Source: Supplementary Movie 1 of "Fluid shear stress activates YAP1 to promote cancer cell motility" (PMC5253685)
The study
The authors grow human cancer cells in soft, collagen-coated PDMS microfluidic channels, either without flow or with medium pumped through to apply wall shear stress like that in lymphatic vessels, and ask whether this force alters the behaviour of the cells and through which signals.

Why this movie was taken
It is the static (no flow) condition, meant for comparison with a matching movie of cells under flow. The cells are PC3, a highly metastatic human prostate cancer line, with no gene manipulation or drug mentioned. They had been in the channel for about 24 h before the experiment. The paper describes phase contrast imaging on an inverted microscope at 37 °C and 5% CO2; there is no fluorescent marker. Single panel. The caption says a 6 h culture period and playback at 7 frames per second. The methods give one image every 3 min, but the file has only about 50 frames, so the real interval between frames is uncertain. No clock or scale bar is visible in the frames supplied.

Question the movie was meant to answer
How, and how much, do individual PC3 cells move over the channel surface when there is no fluid flow?

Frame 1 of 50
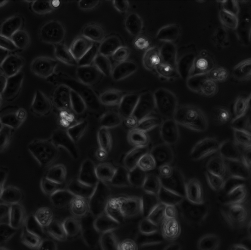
These PC3 prostate cancer cells have settled on the collagen-coated floor of the channel as a crowded but incomplete layer. Most are spread and adherent: they lie flat, with thin phase halos outlining oval to polygonal bodies. Many abut in small groups with straight shared edges, while cell-free gaps between groups leave room to move. In other work, such cells crawl by pushing out actin-driven protrusions, gripping collagen through integrins and pulling the rear in with myosin. PC3 cells commonly lack alpha-catenin, which weakens cadherin junctions, so neighbours that touch here may not be firmly coupled.

A minority are rounded and strongly refractile, including single spheres and a lumpy cluster beside spread cells. Rounding thickens a cell and brightens its halo. Some may be in mitosis, while the lumpy ones are more likely dying or loosely attached; a still image cannot separate these.

The spread cells show no obvious common orientation, and few have a clear broad front and narrow tail. With no flow to load their membranes and adhesions, the movie probes their baseline motility: whether each cell crawls persistently, wanders, or mostly changes shape in place. One frame cannot yet show speed or direction.

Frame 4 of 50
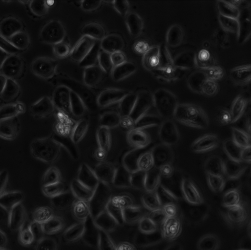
The PC3 cells are crawling and remodelling their edges, but over these three intervals most shift by less than a cell length, with no shared direction. That suggests each cell sets its own polarity, as expected without flow, although crowding may also confine them. Near the refractile spheres, one cell draws its broad body into a compact oval and leaves the narrowing cell below it, while the cell beside that one widens into the vacated space. Protrusion and rear retraction, probably actin- and myosin-driven, would explain this, and the separation fits weak junctions. Elsewhere, a spindle-shaped cell shortens and thickens, giving a brighter halo. This could be retraction or early mitotic rounding.

Other groups keep the same neighbours and shared edges, so motility is uneven across the population. The lumpy cluster loosens into a longer, grainier mass and edges toward the elongated cell below. Its lobes rearrange from frame to frame, which favours blebbing, dying or loosely attached cells, but no cell death is proven here.

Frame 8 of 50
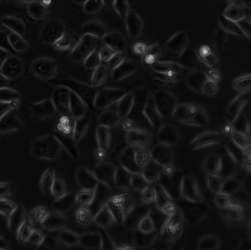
The PC3 cells mostly turn and reshape in place, with little net travel. In the central fan of cells, one elongated cell loses its taper beside a small refractile sphere and swings from lying crosswise to a steep diagonal, mostly between frames 5 and 6. Near the bright spheres, a slender cell edge also swings through a large angle. Such quick turns probably follow release of adhesions at one end, with actomyosin then pulling the body toward the end still gripping collagen. A lower pair rotates from stacked to side by side without parting, so weak junctions need not mean that touching cells separate.

Toward the flank, a spindle cell lengthens toward another small sphere, which shifts ahead of it, possibly pushed or carried by the cell. Some thick cells lower their halos as they flatten, suggesting respreading; I see no clear division. The lumpy cluster has reversed its earlier loosening, condensing into a few smooth, bright lobes, which strengthens but does not prove a dying-cell reading.

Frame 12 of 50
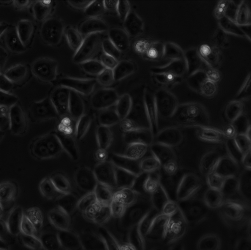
The PC3 cells keep exchanging contacts and shapes without any shared heading, so each still appears to set its own polarity. In the small central group, one cell swings from a diagonal to lie nearly crosswise while the elongated cell below it shortens into a rounded body, mostly by frame 10. A compact neighbour then seems to flatten into the wedge above, yet the group stays touching. Local rear release and actomyosin contraction could turn each cell while neighbours limit its travel.

Other cells do move. The spindle cell on the flank pulls in its blunt rear by frame 10 and edges end-first toward the small sphere, though by well under a cell length. By frame 12 a long, thin process lies stretched behind it toward a neighbour, so part of the rear probably still holds, and tension can build along it. Between two broad cells, another becomes long and narrow. The refractile cell near the upper group flattens and loses its bright halo, supporting respreading. A textured sphere lower down shifts late into a neighbouring cluster, perhaps dragged by spread cells. The lumpy cluster rearranges its lobes but stays put.

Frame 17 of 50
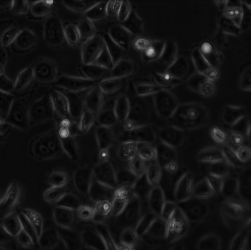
Several PC3 cells now show abrupt rear release, with the body pulled toward whichever end still grips the collagen. The long narrow cell between the broad cells holds its shape until frame 13, then within one interval collapses into a compact teardrop near its upper end. It rounds further by frame 15 and re-extends crosswise by frame 17, so it re-forms its axis roughly at right angles. A tapered cell in the central group also draws in its long end and becomes a compact oval under its neighbours. The flank spindle cell keeps its thin tail until frame 15, then loses it and becomes thick and bright; its earlier directed advance has not turned into a long run.

Fast recoil after slow stretching suggests stored actomyosin tension, released when adhesions fail. The broadest, flattest cells stay put, and the large gap is not invaded. The lumpy cluster resolves into two smooth spheres, each only about half as wide as the newly rounded flank cell. Bodies that small are more likely shrunken cells or cell fragments than two daughters of a division, though only a nuclear marker could tell.

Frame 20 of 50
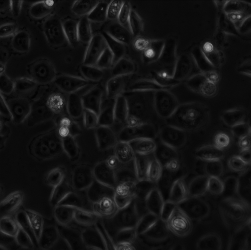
One spread PC3 cell above the paired smooth spheres suddenly loses its flat, elongated form. Between frames 17 and 18 it collapses into a bright, knobbly ball, and its surface lobes still shift by frame 20. This differs from the earlier rear releases because the whole margin is withdrawn. Strong cortical actomyosin contraction with blebbing would explain it, so early apoptosis is more likely than mitotic rounding, which is usually smoother, though death is not proven. The paired spheres neither spread nor change.

Lower down, a tapered cell withdraws its point between frames 18 and 19 and becomes a thick oval around a granular, refractile mass that has been there since the start. That long-standing mass speaks against mitosis; an engulfed neighbour, or a dying cell lying on top, fits better. In contrast, a ring-like rounded cell near the lower clusters flattens and elongates crosswise, regaining spread adhesion. After frame 17 a small refractile sphere leaves the tip of a short upright cell in the centre and moves to the margins of the next cells, consistent with being handed over by contact. The population still shares no direction, and the large gap stays open.

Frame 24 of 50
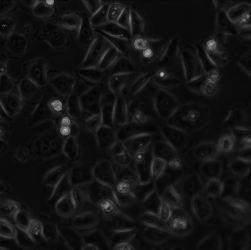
The PC3 cells still trade quick adhesion release for local respreading, with no shared heading. A long crosswise cell in the upper middle stays stretched through frame 22, then within one interval loses its far end and shortens into a diagonal spindle. The tall neighbour beside that end withdraws its corner in the same interval. Their timing suggests that contact or shared tension links the two releases, though coincidence is possible. In the central group, a thick oval cell flattens into a wedge while the cell below lengthens upward beside it, so neighbours refill space as it opens.

A small refractile sphere creeps along the cell margins, then from frame 22 speeds up and crosses to the next cells. It is probably a loosely held fragment or small rounded cell, carried by moving membrane rather than crawling.

The knobbly ball condenses into a smaller, denser mass, which strengthens the apoptotic reading. The paired spheres and large gap remain unchanged.

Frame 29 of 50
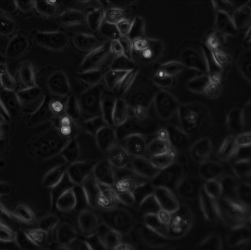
Adhesion release and re-anchoring keep turning the PC3 cells, with little net travel. In the lower central group, a tapered upright cell swings toward the refractile sphere at its neighbour's edge, becoming a crosswise wedge by frame 28 and an oval by frame 29. The cell above rounds up alongside it, while a dark, upright neighbour becomes an oblique oval, so the group repacks without separating. The small travelling sphere moves quickly until frame 26, then stays at a cell corner; this stop-and-go motion fits passive carriage. Higher up, a long diagonal cell process persists through frame 27, then disappears as compact cells occupy that site. Sudden adhesion failure under actomyosin tension probably explains the loss.

The knobbly ball loses its lobes and is a smooth, ring-like body by frame 28, as an ordinary rounded cell would be, which weakens the apoptotic reading. Near the lower flank, the refractile mass held by a broad cell breaks into separate lobes by frame 28 while its host lies flatter. This would fit an engulfed cell being broken down, but nothing here reports digestion. The paired smooth spheres stay put, and the large gap remains open, so active remodelling still produces no collective advance.

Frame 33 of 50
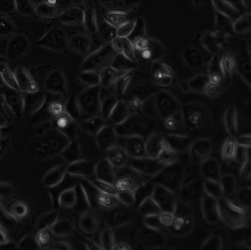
Loss of adhesion and respreading now run side by side in neighbouring PC3 cells, which still turn and repack without a shared heading. Beside the large gap, a bright sphere dims from frame 30 and is flat by frame 32, so it has regained spread contact with the floor. In contrast, several elongated cells near the flanks shorten and brighten; one becomes a ring-like ball between frames 32 and 33. Contraction after adhesion loss or mitotic rounding could explain this, and no division is visible.

In the lower central group, a slim crosswise spindle becomes distinct between frames 31 and 32, probably as a spread cell draws in its sides between neighbours. The small travelling sphere resumes moving after frame 31, again fitting passive carriage.

The paired smooth spheres finally move: they swing together from frame 31, the upper one dims, and by frame 33 only one bright sphere can be seen. The other may lie against or beneath it or may have lost its refractility; fusion is not shown. The former knobbly ball starts to dim and looks broader and grainier from frame 32, so it may be losing height rather than fragmenting. The large gap remains open.

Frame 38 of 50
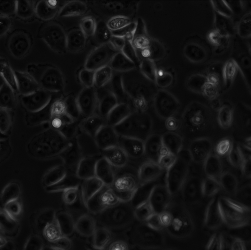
The PC3 layer still repacks in place, but a small refractile sphere now far outpaces it. This is a different body from the earlier traveller, which stays between two cells on the other side of the layer. Between frames 33 and 34 the new sphere leaves a cell tip near the flank by about a cell length, passes over open floor, and is wedged between cells of the upper group by frame 38. Its steps over bare floor exclude carriage by cell membrane. Loose drift or rolling fits, and a fast, weakly attached small cell is also possible.

Among spread cells, adhesion turnover continues. The slim spindle in the lower central group shortens, and broader cells occupy its site by frame 38. Higher up, a slender cell turns upright and flattens, while a tall cell contracts into a thick ring by frame 37. Beside the large gap, the cell that had flattened by frame 32 draws in again, first as a crescent and then as a bright, irregular body by frame 37, so its hold on the floor was brief. The former knobbly ball keeps dimming and its base begins to widen. No shared heading appears, and the large gap stays open.

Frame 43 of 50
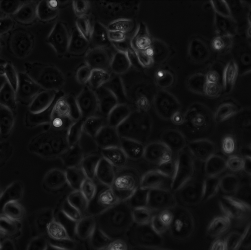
A loose, rounded cell or fragment crosses the large gap over bare floor, advancing about one cell length per interval from frame 39 and leaving the gap by frame 42. It is probably the sphere last seen wedged in the upper group. A second, dark and out-of-focus body follows it across in frames 40–42, on nearly the same heading at about three quarters of its speed. Two unanchored bodies moving together favour slow residual drift of the medium, although amoeboid crawling is not excluded. Anchored spread cells do not follow, and the gap stays uncolonised.

The former knobbly ball now draws out into a broad, granular, triangular cell, clearly spread by frames 41–43. If this is one cell throughout, its sudden collapse was reversible contraction rather than committed death; a neighbour closing around its remains could look similar.

Near the lower flank, a broad, fan-like cell keeps its long edges until frame 41, then loses one and contracts into a thick oval by frame 43, again suggesting adhesion failure under actomyosin tension. Lower centrally, a thin crosswise cell and its ring-like neighbour give way to a stack of compact, oblique cells, mostly by frame 41. The irregular body beside the large gap smooths into a sphere, and no division is visible.

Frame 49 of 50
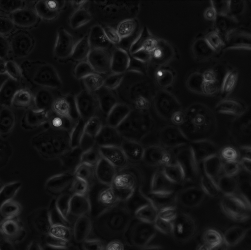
Anchorage is still being lost and regained cell by cell, and respreading is prominent here. A round, bright cell below the large gap holds its shape through frame 45, opens out by frame 48, then becomes an oblique wedge by frame 49. It lies where a cell flattened by frame 32 and rounded again by frame 37, so one cell has probably gone through this cycle twice. A lower central sphere dims from about frame 46 and flattens into a crosswise spindle. Neither is seen to divide, so for these two a reversible loss of adhesion fits better than mitosis or death. The opposite occurs near the large oval cell on the other flank: an elongated neighbour apparently contracts into a thick ring by frame 47, and the oval cell loses its long edge soon after, perhaps through shared tension.

A small refractile sphere enters the large gap by frame 46 and slows almost to a stop as it reaches the cells bordering it. It enters from a different side than the one by which the earlier sphere left, so it is probably another loose body, and both drift and amoeboid crawling remain possible. The spread PC3 cells still turn and repack without a shared heading or filling the gap: active but poorly persistent motility without applied flow.

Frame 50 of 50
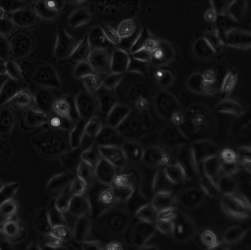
The PC3 cells end as they began, re-forming their shapes in place while anchorage changes cell by cell. Beside the open floor on the flank opposite the large gap, a tapered cell draws in its long lower tip within this one interval and becomes a compact oval against its neighbour, again fitting rear release under actomyosin tension. Just above, a rounded cell in the same chain lengthens, so contraction and extension occur side by side. The broad, very flat cell bordering that space barely moves.

Below the large gap, the wedge-shaped cell loses more of its bright halo and flattens, supporting respreading. Near the lower flank, a thick, irregular cell rounds into a smooth ring; mitotic rounding or detachment could both explain this. The small refractile sphere stays beside the gap's bordering cells, probably lodged or weakly stuck there.

Both open areas remain unfilled. Without applied flow, these cells are restless but poorly persistent, with no common heading.

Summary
These PC3 cells probably move through a cycle of actin-driven spreading, integrin grip on collagen and myosin contraction that frees one end. Each cell appears to set its own direction. If 50 frames span 6 h, one frame is about 7 min; at the stated 3 min interval, the movie lasts only about 2.5 h.

Cells turned and swapped contacts throughout. One long cell, stretched between broad neighbours at frame 12, collapsed within an interval after frame 13 and re-extended crosswise by frame 17 (about 2 h on the 6 h scale). A crosswise cell recoiled similarly just after frame 22 (about 2.6 h). Another collapsed into a knobbly ball between frames 17 and 18, smoothed by frame 28, and apparently spread again by frames 41–43. Other rounded cells respread at frames 30–32 and 45–49. I saw no clear division. A loose sphere crossed the large gap in frames 39–42, but spread cells never filled it. By frame 50 the layer had been extensively repacked without collective advance.

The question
Partly answered. Without applied flow, PC3 cells are motile but poorly persistent. Most turn, stretch, recoil and shift by about a cell length or less over a few frames. Frames 4–8 show turning in place, 12–17 recoil and reorientation, and 43–50 continued remodelling. The flank spindle cell's short advance by frame 12 is a brief exception, lost by frame 17. Local cell patches move a median of roughly 2–3% of a cell length per frame with almost no common heading, and the open floor stays near 14% of the field. In the matching flow movie the same measure is nearly twice as large, with a weak shared heading, but that layer is sparser and each condition is one field, so shear is not isolated as the cause. Speed in micrometres per hour needs a scale bar and a sure frame interval, and single-cell path length needs tracking of individual cells. Crowding may also limit travel.

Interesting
Rounded cells can respread without dividing. A cell beside the large gap probably flattened, rounded and flattened again (frames 30–37 and 47–49), and the knobbly ball apparently recovered its spread form. I am fairly confident of the respreading, less so that the knobbly ball is one cell throughout, because a neighbour could have enclosed it. Blebbing PC3 cells that recover have been filmed elsewhere, under drug stress (PMC4679176). Labelled chromatin, a caspase reporter and paxillin imaging, with ROCK inhibition, would test this.

A broad cell near the lower flank holds a granular, refractile mass that becomes lobed by frame 28 and then shrinks to a small two-lobed body, while its host flattens. It may be an engulfed cell being digested; engulfment and eating of dying cells are reported in PC3 (PMC4679176). Another broad, nearly fixed cell holds a refractile body throughout, and a third shows what look like two nuclei (frames 12, 24, 50), as in multinucleated giant PC3 cells (PMC1828067). Confidence is moderate for the shrinkage, low for its cause; nuclear, membrane and lysosome dyes with confocal sections would distinguish these.

Two small spheres travelled separately: one moved stop-and-go along cell margins (frames 17–33), and another outran all spread cells over bare floor (frames 33–42). A second unanchored body followed the fast one across the gap on nearly the same heading, which favours slow residual flow over amoeboid crawling. Inert tracer beads, a viability dye and sealed ports would decide, and would check how static this control is.

